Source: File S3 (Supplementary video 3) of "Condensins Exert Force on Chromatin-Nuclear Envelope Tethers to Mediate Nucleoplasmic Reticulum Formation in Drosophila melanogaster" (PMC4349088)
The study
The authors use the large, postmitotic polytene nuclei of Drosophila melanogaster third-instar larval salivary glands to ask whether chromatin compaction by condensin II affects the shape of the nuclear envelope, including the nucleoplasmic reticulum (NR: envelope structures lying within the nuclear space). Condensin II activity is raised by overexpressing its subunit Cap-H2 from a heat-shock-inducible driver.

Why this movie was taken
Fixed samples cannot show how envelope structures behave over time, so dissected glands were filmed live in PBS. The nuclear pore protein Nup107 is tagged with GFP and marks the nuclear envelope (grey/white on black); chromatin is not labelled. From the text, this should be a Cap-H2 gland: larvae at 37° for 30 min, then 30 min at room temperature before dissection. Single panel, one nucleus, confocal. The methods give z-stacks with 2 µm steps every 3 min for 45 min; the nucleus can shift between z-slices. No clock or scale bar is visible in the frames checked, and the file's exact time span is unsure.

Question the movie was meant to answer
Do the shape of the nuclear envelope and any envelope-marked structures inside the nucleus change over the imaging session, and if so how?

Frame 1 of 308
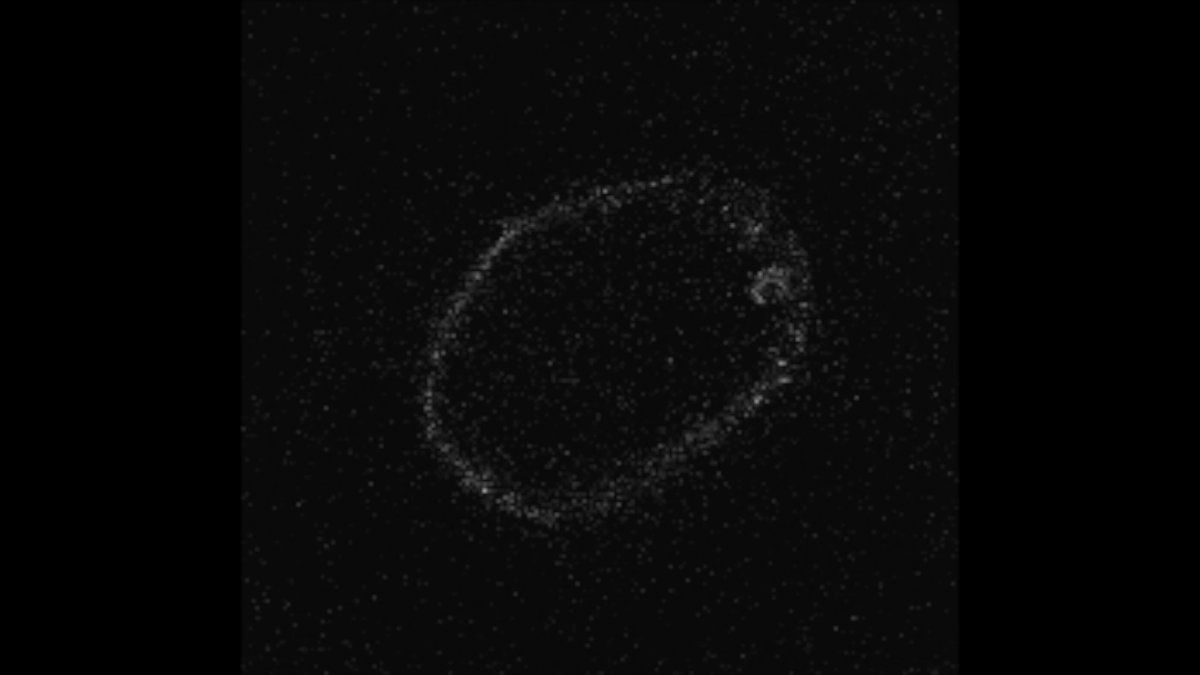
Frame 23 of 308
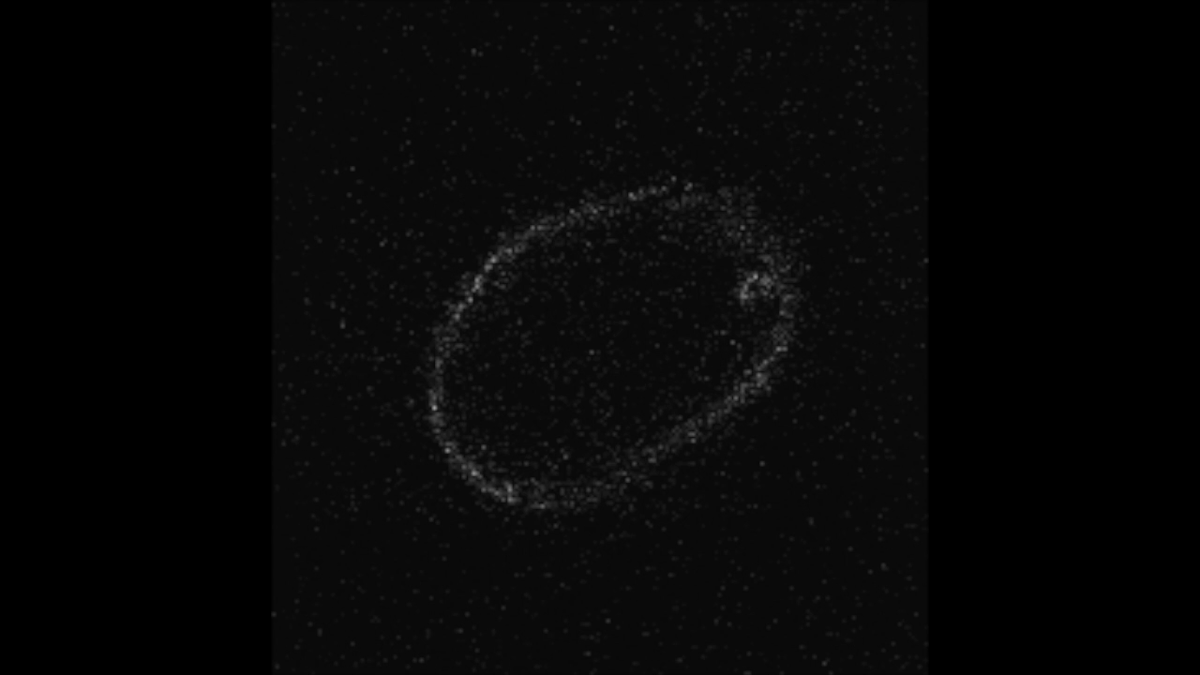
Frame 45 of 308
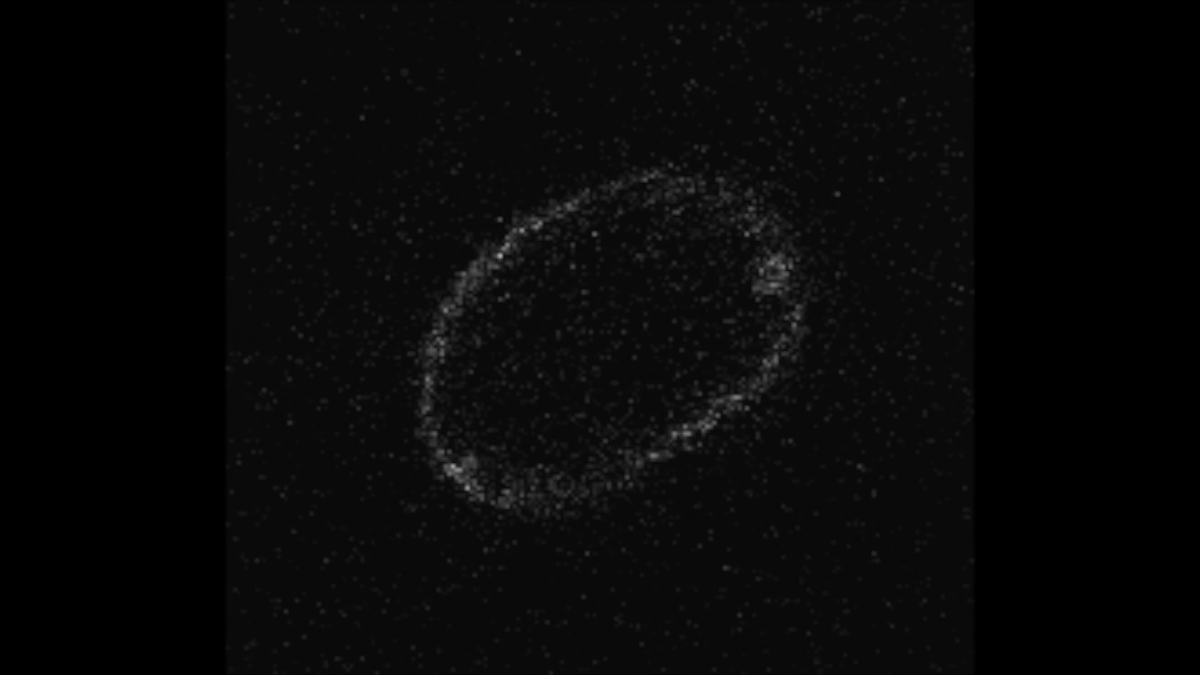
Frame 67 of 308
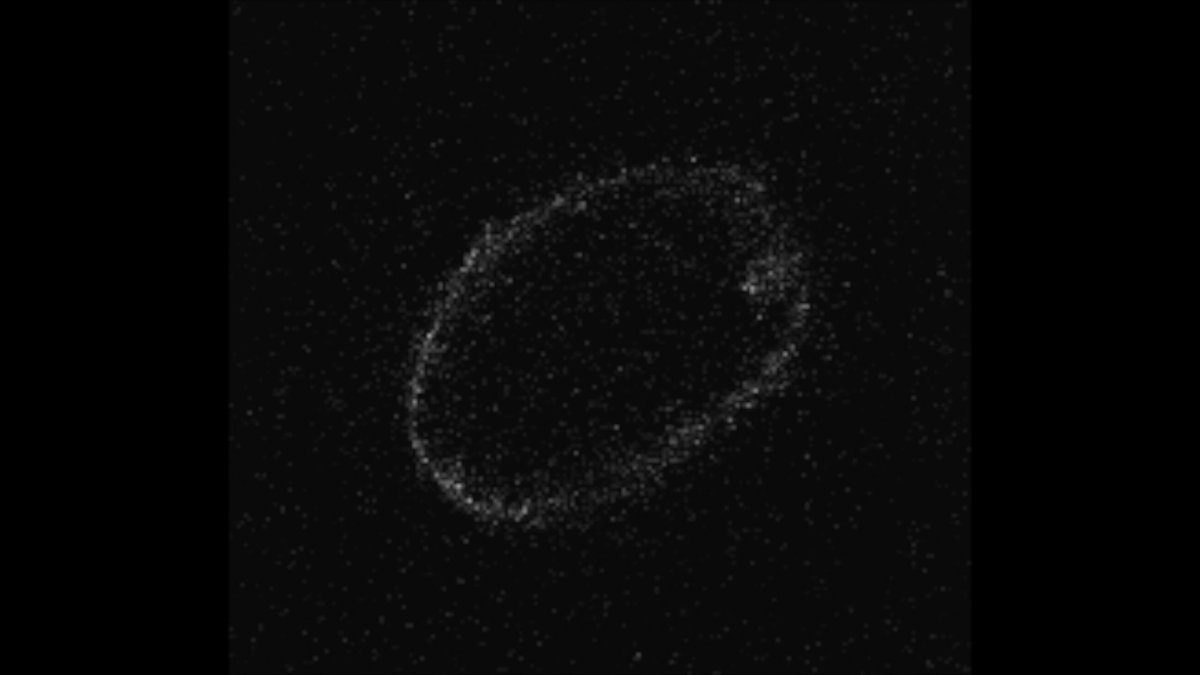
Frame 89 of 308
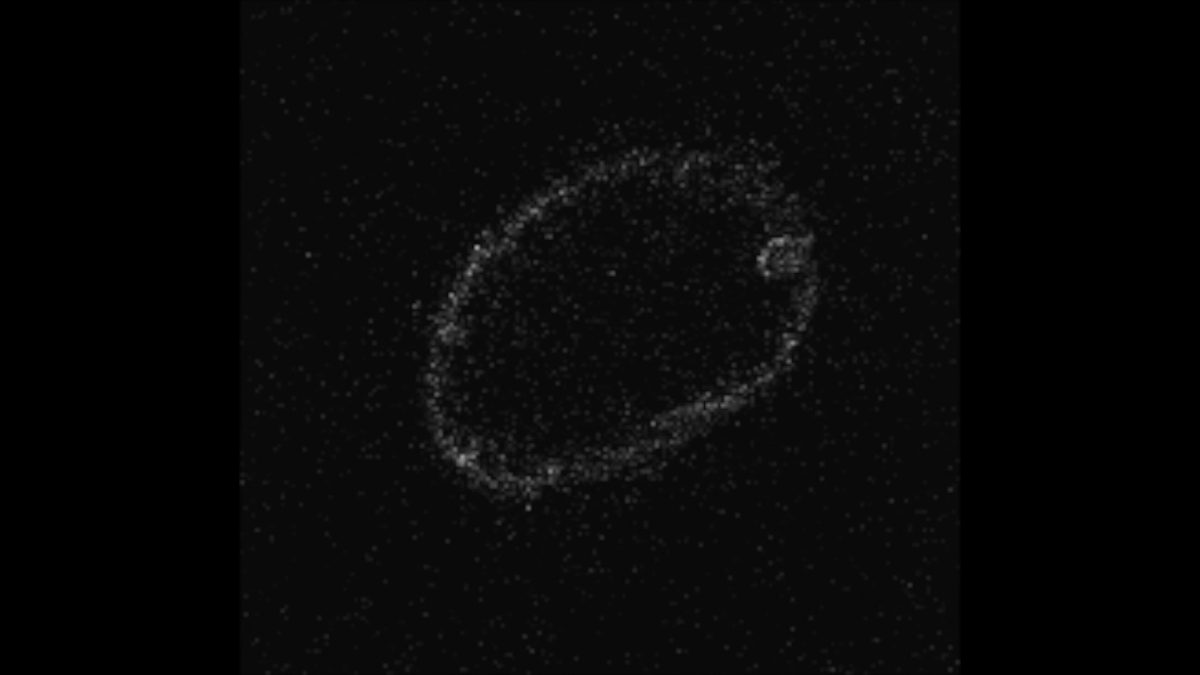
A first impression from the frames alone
The internal pocket flattens into the rim and disappears while the envelope becomes more deformed. Frames: the pocket is a standing hook or loop in nearly every view to 177, a spur joined to the rim at 199, a patch pressed on the rim at 221, and absent at 243, 265, 287 and 301. Over the same interval the outline becomes concave on both flanks. If chromatin compaction only drew membrane inward, a pre-existing infolding should deepen or persist. Inference: infoldings may act as a membrane reserve that is pulled flat when the surface is deformed elsewhere, so gross indentation and nucleoplasmic reticulum could compete for envelope area. Loss from the imaged section is not excluded, although 265 resembles the section type of 221 and lacks the pocket.

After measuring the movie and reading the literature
Inner pocket of nuclear envelope merges back, disappears
In one fly salivary-gland nucleus a small hollow infolding shortens into the nuclear rim and is no longer seen in the imaged slice after about half an hour, which the authors already report as resorption; whether it truly vanished in three dimensions is untested, and the added idea that it supplies membrane to dents elsewhere is not supported.

The test that would decide this, following the pocket through neighbouring optical slices, cannot be run: no z-stack of this nucleus is supplied. Everything below concerns one pocket in one slice of one nucleus.

The file holds 14 distinct images, matching Figure S8, 0'-39'. A Nup107-marked infolding is a hook or ring in nine of them, a spur at 27', a patch on the rim at 30', and inseparable from the rim in the last three. Its signal deep inside the rim exceeds every other sector through the tenth image and is ordinary in the last three. Pasting earlier full-depth pockets into the late images recovers all 15, so a pocket of that depth is absent from these slices. A pocket 20 pixels shallower would be missed. 'Shortened or gone' is therefore seen; 'completely flattened' is not shown.

Several results weaken true resorption. Beside the pocket the rim widens from 19 to 31 pixels exactly at the loss, so frame 265 does not match the section at 221 as the first reader argued. The pocket signal dipped nearly as low once before, in still 3, and recovered. In File S1 a bud drops to or near background for two of 16 images and then returns. The authors themselves warn of features moving between slices. On the other side, rim width did not predict pocket signal before the loss, and the stages are orderly. I put real shortening at about 55%, slice loss at about 40%.

Deformation is only partly as described: the upper-left flank caves in, to 17% of mean radius, while the lower-right shows no sustained rise. The large dent follows the loss. Pocket signal correlates with concavity at -0.56, but equally with rim width, so the correlation carries no specific support for competition. In File S1, the only other Cap-H2 movie, bud and flank concavity rise together. The control has no comparable pocket to test. The authors' model draws indentation and nucleoplasmic reticulum as joint results of chromatin pulling. The membrane-reserve mechanism, like any cause here, is untested and has one nucleus out of one against it.

The event itself is the authors' stated result, 'resorbed back into the envelope'. Reversible nucleoplasmic reticulum (PMC5547041) and folds as stored nuclear surface (PMC10308086; PMC13650492) are also in print. Nothing supported is left as new. Score: low.

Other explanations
1. Pocket leaves the slice by z-shift, rotation or tilt: about 40% as main cause. For: rim widening at the loss, fuzzy upper flank (FWHM 15 to 68 px), still-3 dip, and temporary loss of the File S1 bud. Against: orderly spur and patch stages. Not excluded.
2. Pocket hidden by the thick bright rim at full depth: under 5% (15 of 15 pasted pockets recovered). A shortened pocket hidden by the rim is NOT excluded; it counts as partial shortening under the best explanation.
3. Membrane reserve, dents pulling the pocket flat: 5-8%, as a mechanism behind real shortening. For: concavity and pocket signal correlate (-0.56, p=0.04), and smaller dents precede the loss. Against: -0.45, p=0.22 in stills 1-9; rim width gives the same -0.56 over all stills, so the correlation is not specific; the largest dent follows the loss; in File S1 bud and flank concavity rise together (13.9 to 32.1 grey levels, 1.1 to 6.6%).
4. Rounding or swelling in PBS: control folds smooth in File S2, but this nucleus becomes more dented.
5. Chromatin tether release or weaker pulling: compatible with the authors' model, untestable without a chromatin label.

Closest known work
PMC4349088 (opened; the source, nearest): same movie, same claim of resorption. Left as new: only the unsupported reserve link.
PMC5547041 (opened): NR number returns to control level within 24 h of saquinavir removal; reversible NR at population level in cultured cells, and NR formation attributed to new lipid and lamin.
PMC13650492 (opened): reversible nuclear wrinkles explained by redistribution of excess surface area; human epithelial cells, wrinkles not NR.
PMC10308086 (opened): excess lamina area in folds permits shape change; the general reserve idea, without NR or condensin.
PMC9243388 (opened; review): balance of folded and unfolded nuclei; cites the source for pulling-in.

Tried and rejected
Absolute area and perimeter trends: crop widths and possibly scale differ between stills. First outline and pocket measures: replaced by a half-maximum edge and deeper band. Whole-outline concavity in File S1: contaminated by a neighbouring nucleus, so only the lower-right sector is used. First File S2 outline failed (46%) and is ignored. Bleaching: the rim brightens. My earlier claim that 15 of 15 recovered pasted pockets nearly settles absence: narrowed after shallower pockets were missed. My earlier statement that the File S1 bud simply persists: corrected, it drops out in 2 of 16 stills.

